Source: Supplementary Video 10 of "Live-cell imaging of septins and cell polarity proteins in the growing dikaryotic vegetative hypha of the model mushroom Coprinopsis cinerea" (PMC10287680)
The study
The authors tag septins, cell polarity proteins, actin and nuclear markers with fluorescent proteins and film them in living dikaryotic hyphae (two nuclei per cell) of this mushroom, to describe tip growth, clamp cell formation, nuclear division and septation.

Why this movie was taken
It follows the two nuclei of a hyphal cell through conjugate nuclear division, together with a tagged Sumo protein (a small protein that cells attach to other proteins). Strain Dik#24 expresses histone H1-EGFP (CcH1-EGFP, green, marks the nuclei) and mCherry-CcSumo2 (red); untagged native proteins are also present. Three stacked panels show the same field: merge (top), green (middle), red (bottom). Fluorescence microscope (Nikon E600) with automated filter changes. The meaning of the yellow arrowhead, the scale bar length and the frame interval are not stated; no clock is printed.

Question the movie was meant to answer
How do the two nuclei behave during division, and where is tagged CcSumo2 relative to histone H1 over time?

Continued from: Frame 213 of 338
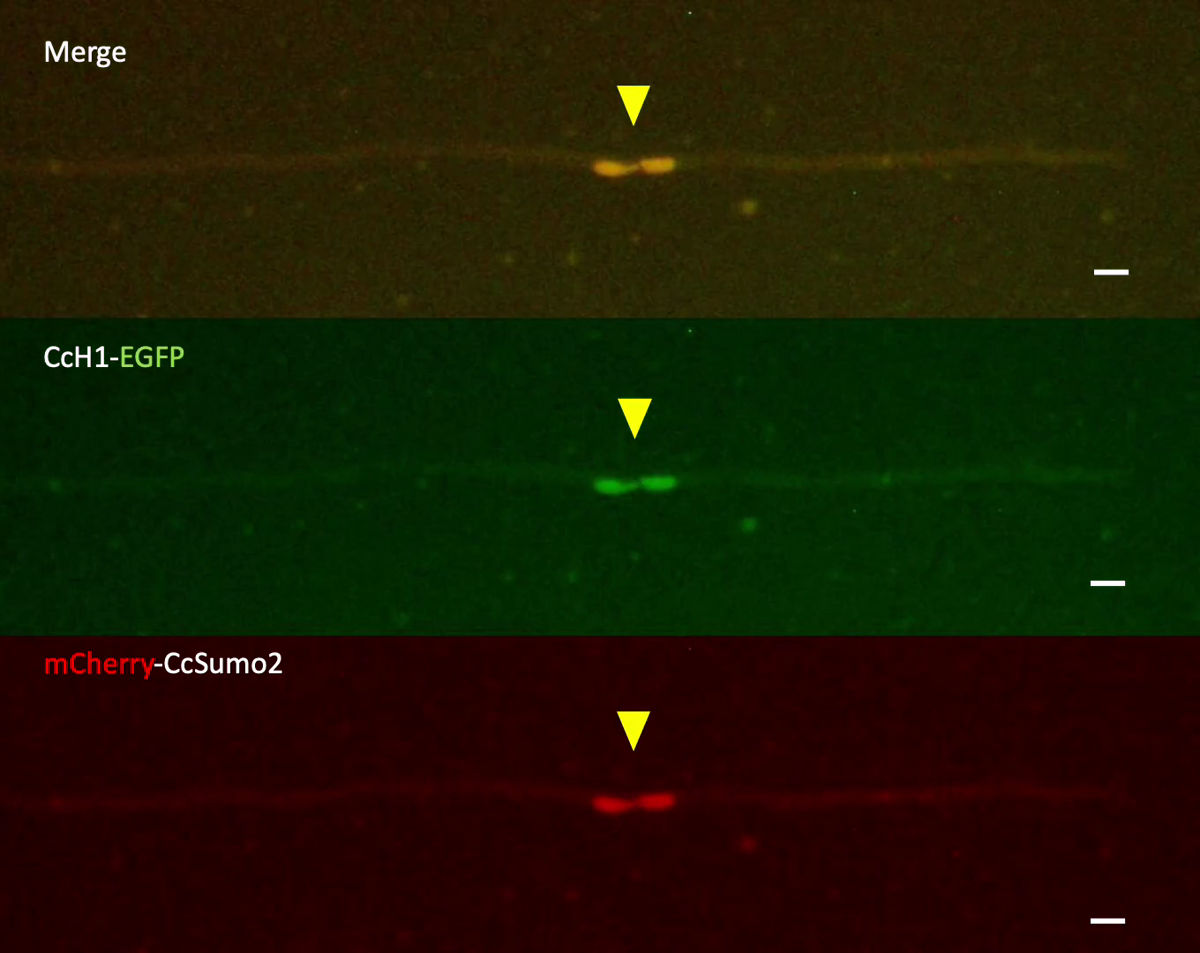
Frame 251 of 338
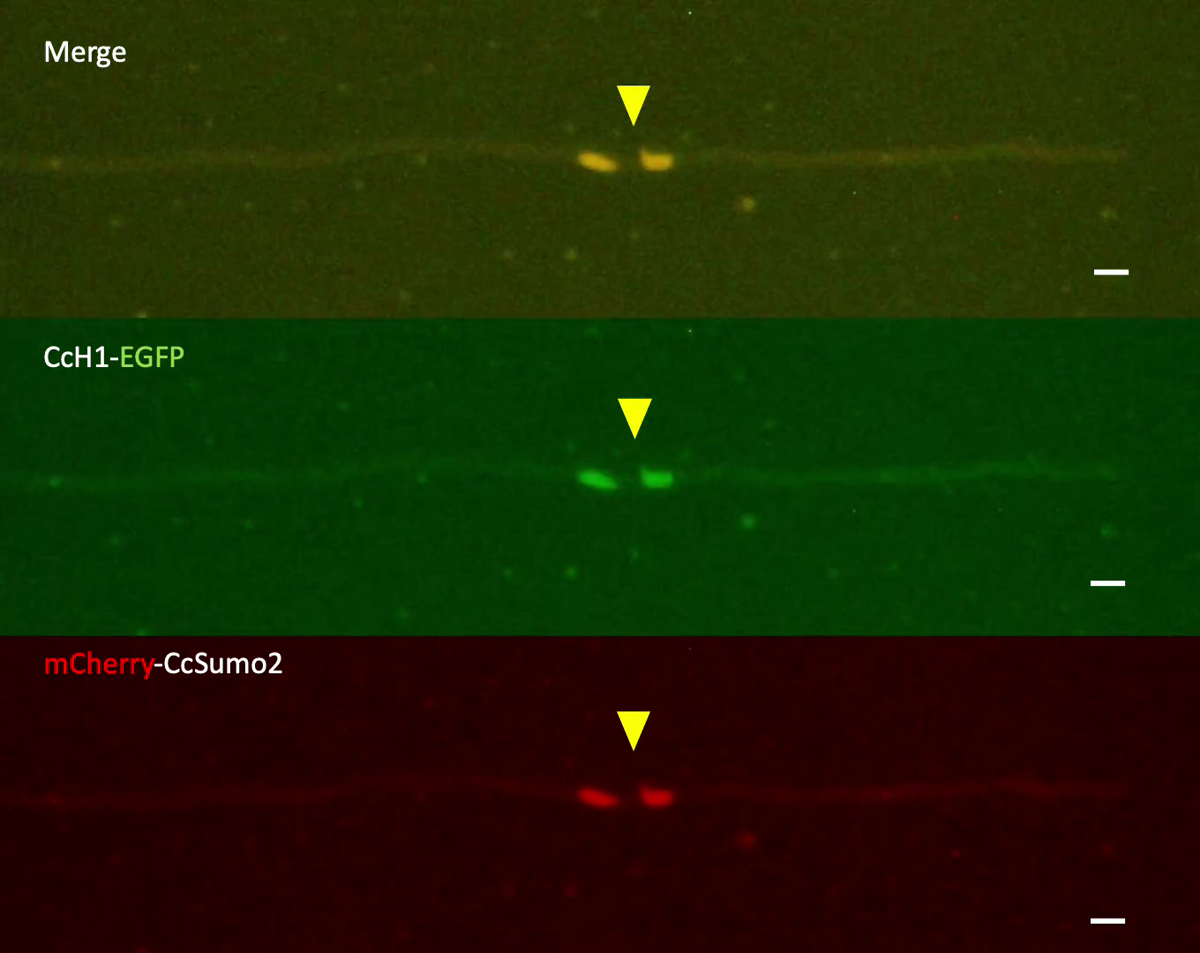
The rear nucleus has backed away from its partner while the front nucleus stays almost in place, so the near-contact of the last note has opened into a clear gap. Relative to the fixed specks outside the hypha, most of the retreat comes in the first two-thirds of the interval, after which the pair holds its new spacing. One nucleus moving alone again argues against shared cytoplasmic flow. A rearward pull, or release of a forward one, would explain it, probably through microtubules.

The rear nucleus lies obliquely, still narrowing toward its partner. The front nucleus ends shorter and blunter, and over the last few minutes its rear end grows a small corner toward the side of the hypha marked for the clamp. Weak CcSumo2 signal appears past the hyphal edge there, where there was none before. The nucleus may be starting to push or be pulled into a very young clamp, although the clamp wall is not visible and rotation or focus could shape the corner too. Neither nucleus has divided.

CcSumo2 still matches H1 in both nuclei, with no visible release into the gap.

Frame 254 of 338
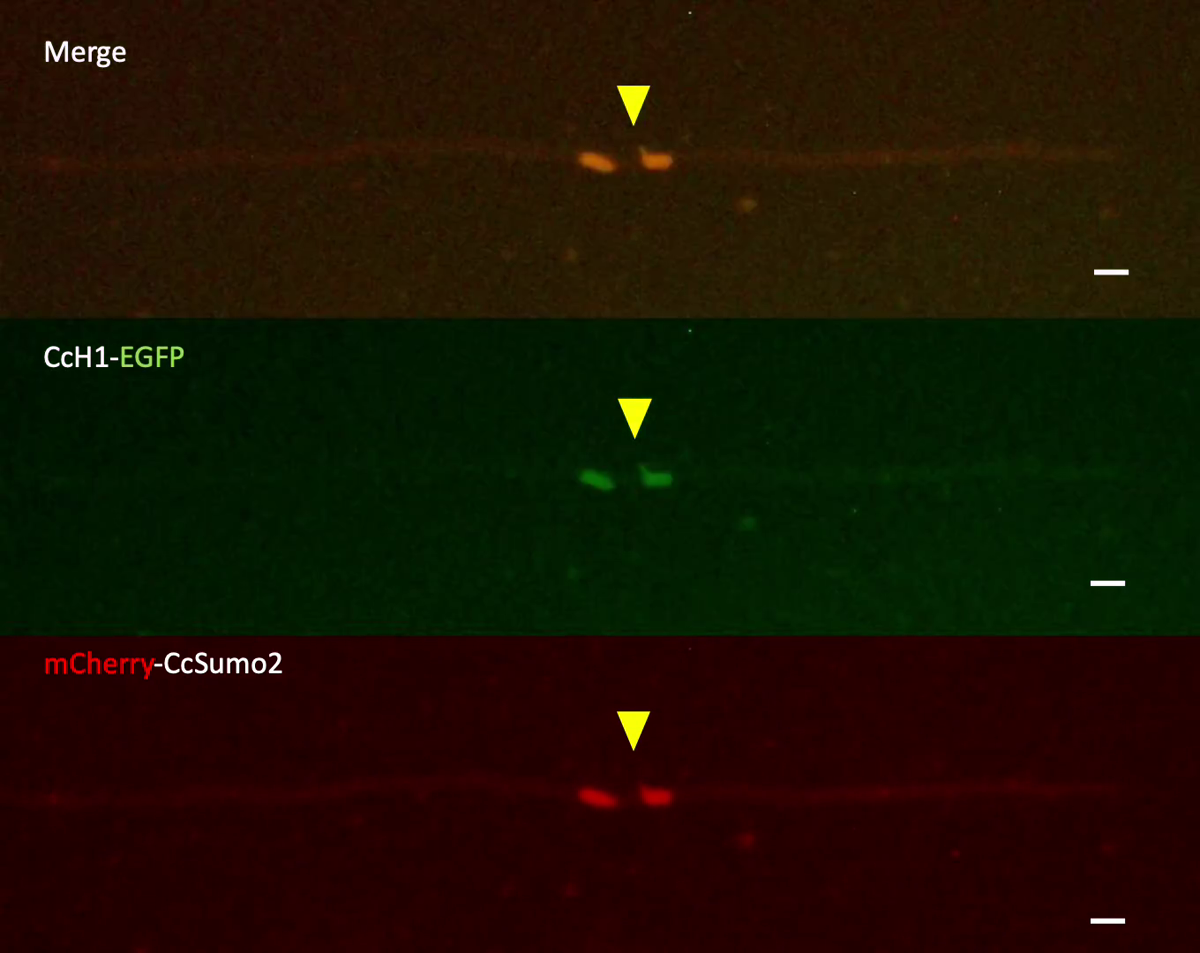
The nuclear pair is holding the spacing left by the rear nucleus's retreat, and neither nucleus shows a visible start of mitosis. Both keep their positions relative to each other and to the fixed specks outside the hypha, so whatever moved the rear nucleus is balanced or inactive over this one minute.

The H1 signal falls abruptly in the last frame, but the medium and specks dim with it while CcSumo2 stays steady, so this is an imaging change and not histone loss. With less background haze, the front nucleus's corner stands out as a small point at its rear end, on the side of the hypha where the clamp is marked to emerge. CcSumo2 shows a similar corner, so it is probably a real feature of the nucleus. In another hypha of this study filmed with brightfield, the front nucleus sends just such a point into the young clamp before mitosis. That is the likeliest reading here, with a pull at the spindle pole body as a possible cause, but neither that body, microtubules nor the clamp wall can be seen. CcSumo2 remains within both nuclei.

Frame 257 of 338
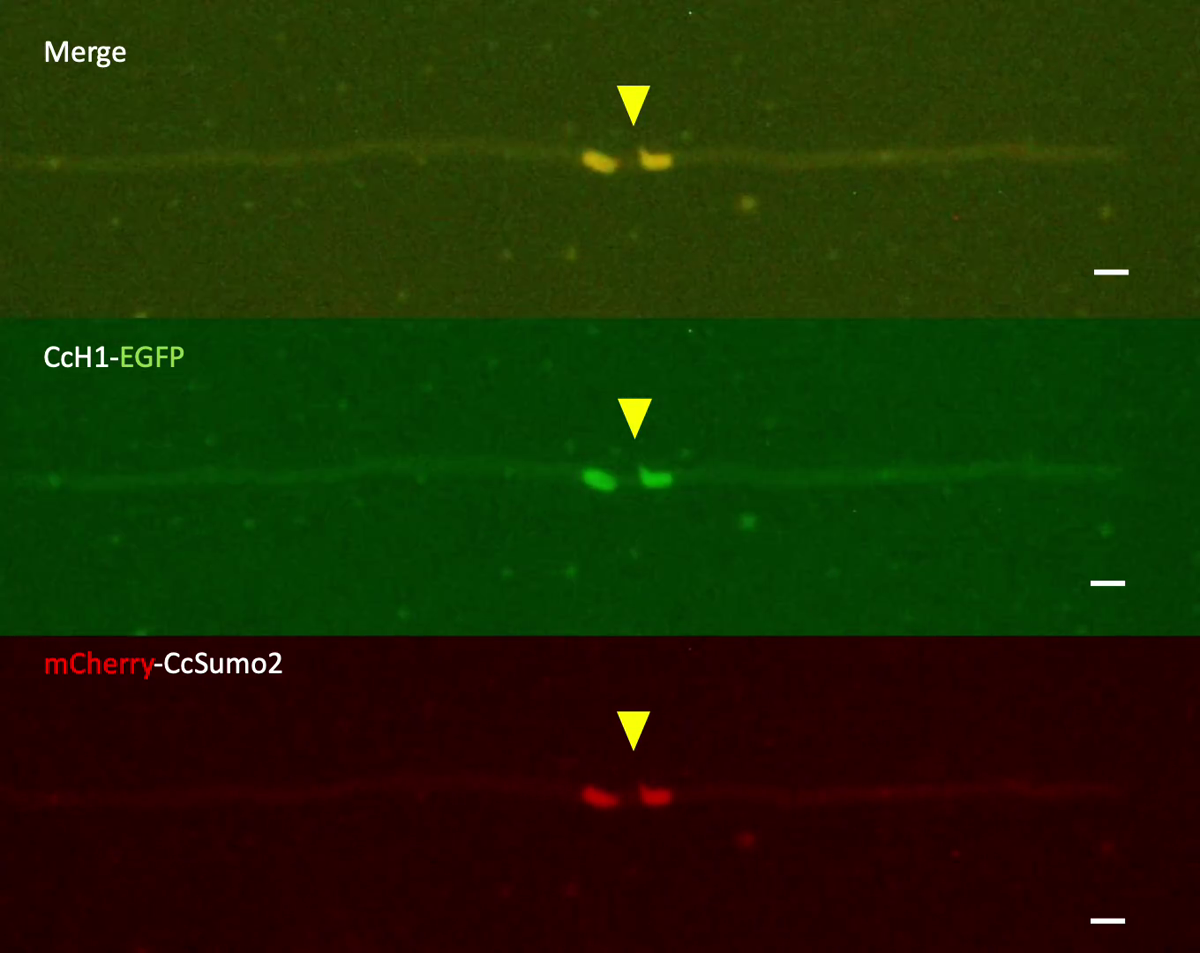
The nuclear pair is still paused, with no visible start of mitosis. The front nucleus stays in place against the fixed specks outside the hypha. The rear nucleus looks slightly blunter and perhaps a touch closer to its partner in the last frame, in both H1 and CcSumo2, but the change is too small to call renewed movement or condensation.

The H1 channel brightens abruptly, but the medium and specks brighten with it while CcSumo2 stays about the same, so chromatin has not gained histone and the nuclei have not released it into the cytoplasm. The front nucleus keeps its rear corner in this brighter view, and the corner reaches slightly past the edge of the hypha toward the marked clamp site. This strengthens the case that it is a real deformation, probably into a small clamp whose own outline is too faint to see. CcSumo2 still coincides with both H1 masses, so the nuclear SUMO pool appears to be retained.

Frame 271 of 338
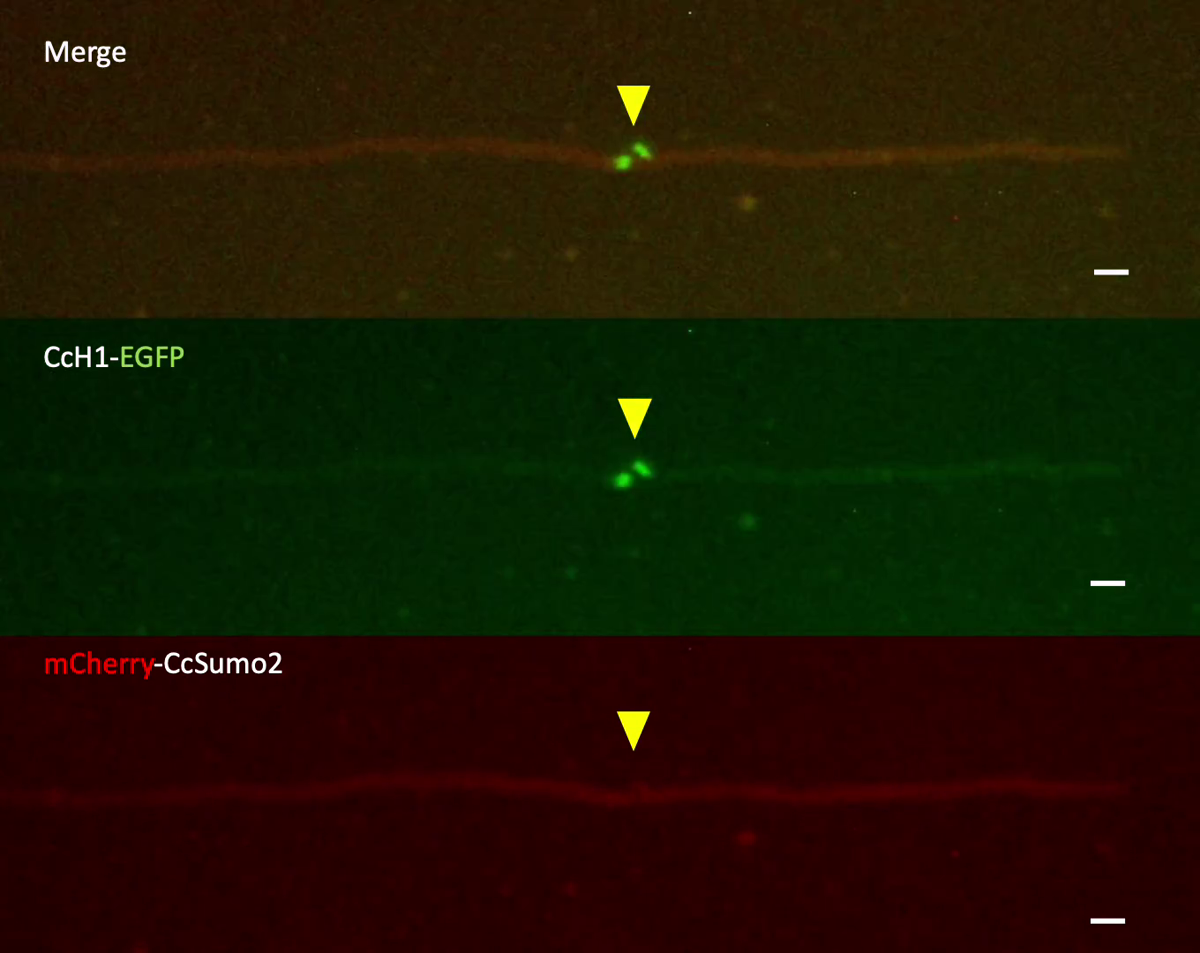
Both nuclei have entered mitosis, and their CcSumo2 pool has dispersed into the cytoplasm while H1 stays on chromatin. The rear nucleus loses CcSumo2 first, while its partner still holds it, and the front nucleus follows about one minute later, so the pair is closely but not perfectly synchronised. Each nucleus loses CcSumo2 while its H1 mass is still elongated and compacts in the next minute or two, so release comes before the visible rounding of the chromatin. CcSumo2 brightens along the hypha, which argues for release rather than bleaching or destruction. Probably the nuclear envelope or its pores become leaky; in the basidiomycete yeast Cryptococcus neoformans the envelope ruptures in mitosis and a nuclear reporter leaks out (PMC6392335). De-SUMOylation could also free the protein. Bright H1 without matching CcSumo2 also rules out bleed-through as the source of the earlier nuclear CcSumo2 signal.

The cytoplasmic CcSumo2 now outlines a small bulge beside the arrowhead, which is probably the young clamp. The front chromatin stretches through its rear corner toward this bulge, then shortens into an oblique rod there as the two masses draw together. This supports a pull into the clamp, probably by microtubules. Sister chromatin has not visibly separated.

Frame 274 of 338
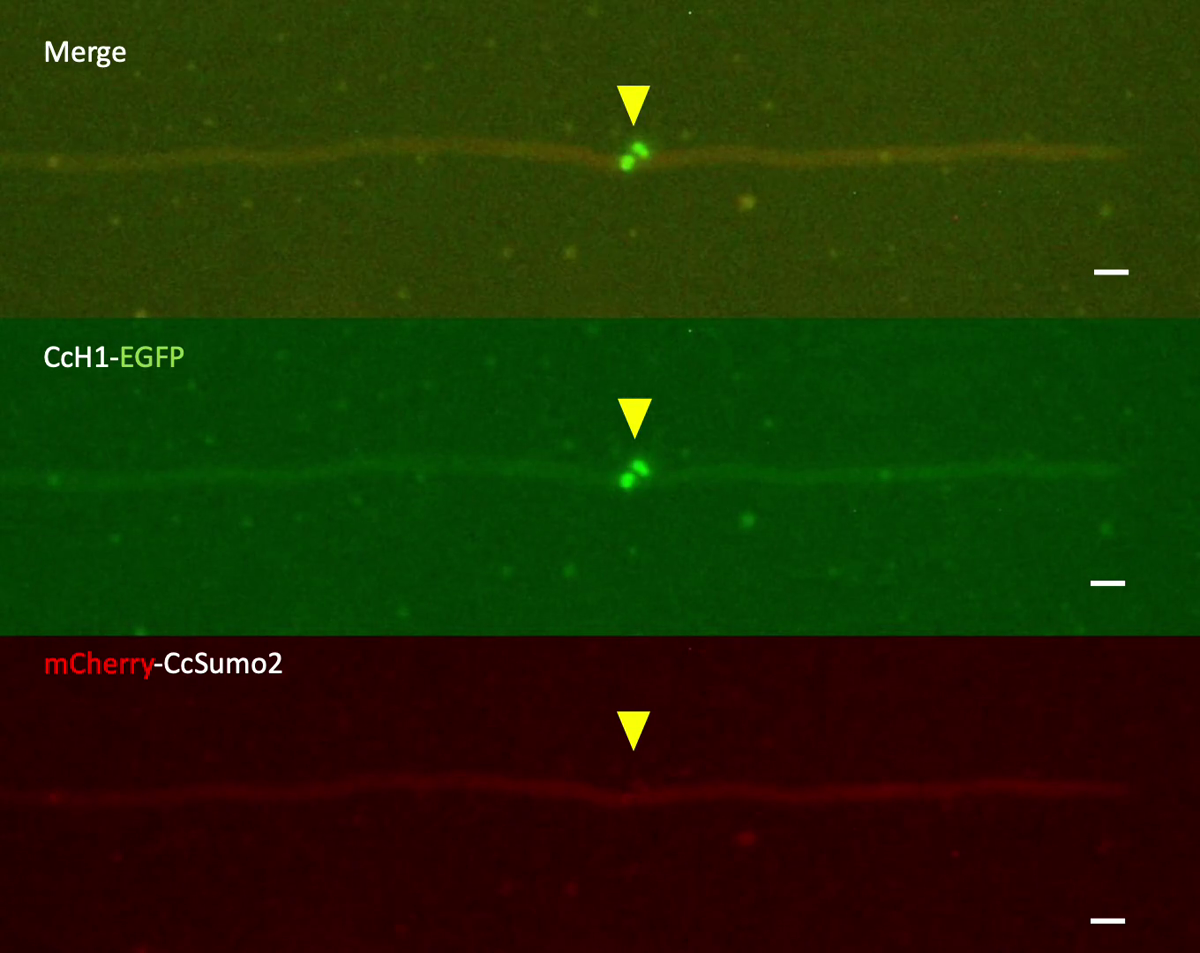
Both nuclei remain in mitosis with their chromatin compacted and CcSumo2 dispersed, probably before anaphase, since neither H1 mass has visibly split into sisters. Within this minute the rear chromatin shifts slightly forward, and the front rod shortens into a rounder body, so the two masses now almost touch. Further condensation, or congression of chromosomes on each spindle, could explain the rounding, although a rod turning toward the viewer would look similar. The pair lies obliquely, with the front mass at or just beyond one edge of the hypha. It coincides with the small CcSumo2-filled bulge beside the arrowhead, so this nucleus has probably entered the clamp, while its partner stays in the main axis.

CcSumo2 stays spread along the hypha with no matching bright nuclear bodies, so its release persists rather than being a momentary dip. The H1 haze and specks brighten throughout the medium as well, so this is an imaging change and does not show histone leaving chromatin.

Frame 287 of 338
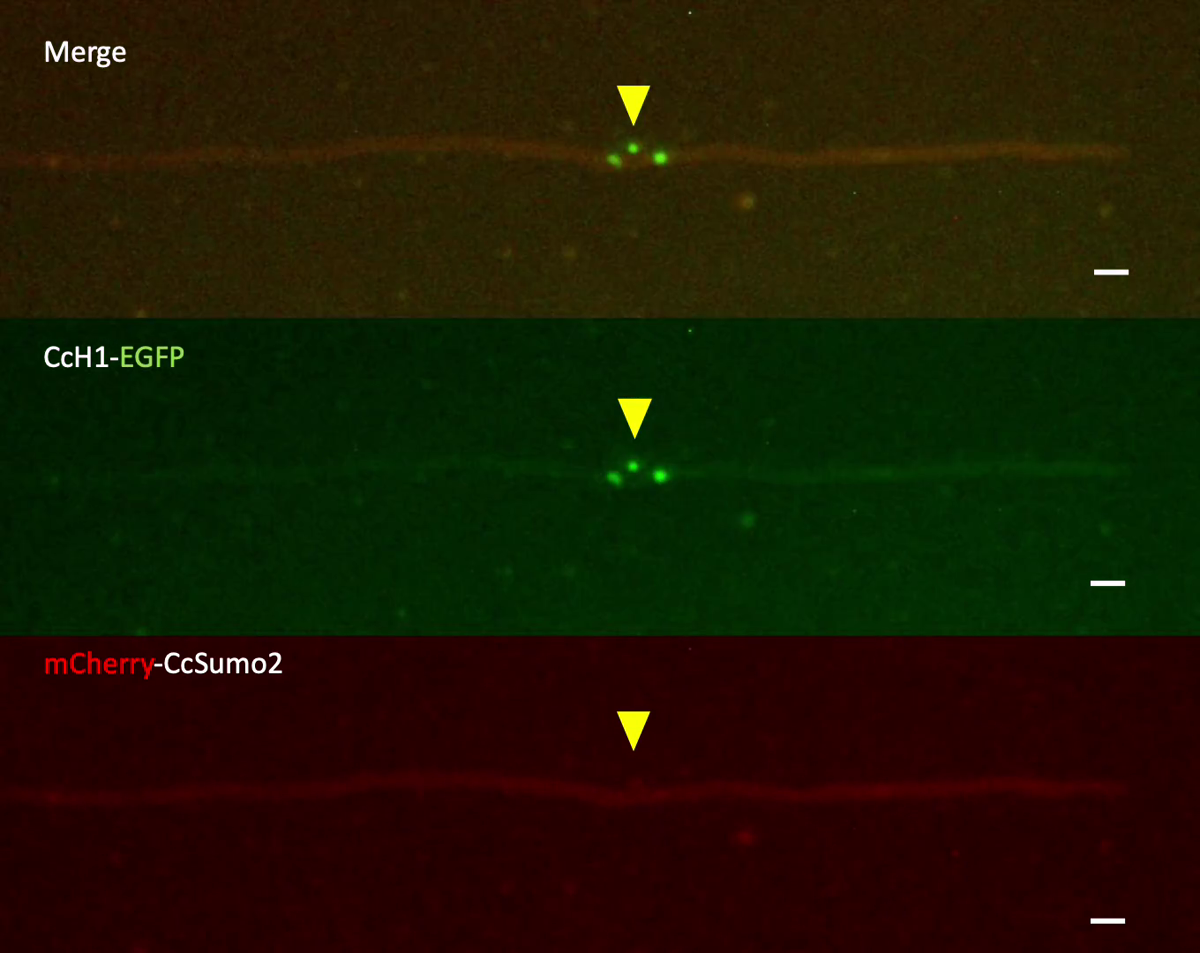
Both nuclei have now gone through anaphase, and their sister chromatin is moving apart. The chromatin in the main axis splits first, and the mass in the clamp follows about a minute later, so the small stagger between the partners persists. Four bodies are then resolved, two along the hyphal axis and two at the clamp. One of the clamp pair next moves forward out of the clamp and joins the forward axial daughter, and these two end overlapped as one brighter spot. The three final spots therefore represent four daughter sets. Elongating spindles would drive this, though microtubules are unlabelled.

This is the sorting expected in a dikaryon: each nucleus contributes one daughter toward the tip, while the sister of one stays behind and the sister of the other stays in the clamp. The edge mass is probably the clamp nucleus, because it stays beside the arrowhead that marks clamp emergence and inside the weak CcSumo2 bulge.

CcSumo2 stays spread through the cytoplasm without a distinct body at each daughter, so its nuclear pool has not yet been rebuilt. The final H1 dimming includes the medium and is an imaging change.

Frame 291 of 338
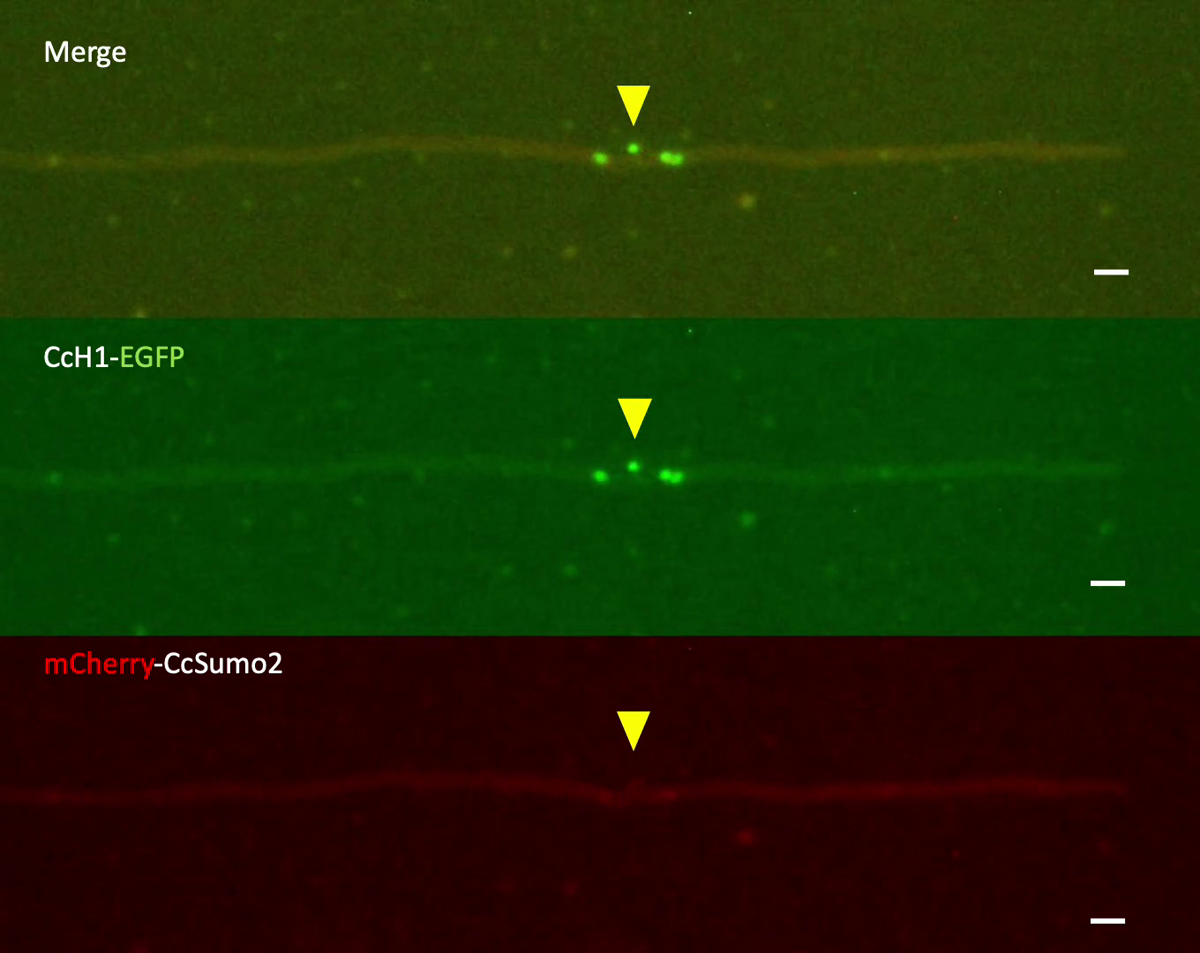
The daughter chromatin is still being driven apart, and the forward H1 spot now resolves into two touching bodies. With one mass behind and one at the hypha's edge, this makes four again. The rear mass moves farther than the forward pair in this minute, and both now lie about 10 µm from the division site, while the edge mass stays beside the arrowhead. Late-anaphase spindle elongation, probably aided by astral microtubules pulling from outside, would produce this, and a nucleus held in a clamp would be expected to stay put. Because one forward body came from each dividing nucleus, the tip side should hold one of each mating type, although H1 cannot identify the types.

CcSumo2 remains mainly in the cytoplasm, but weak spots now stand out at the rear daughter and the forward pair, probably the first nuclear re-import. None is clear at the edge mass, which sits in a faint CcSumo2 bulge, probably clamp cytoplasm. The H1 background rise includes the medium and is an imaging change.

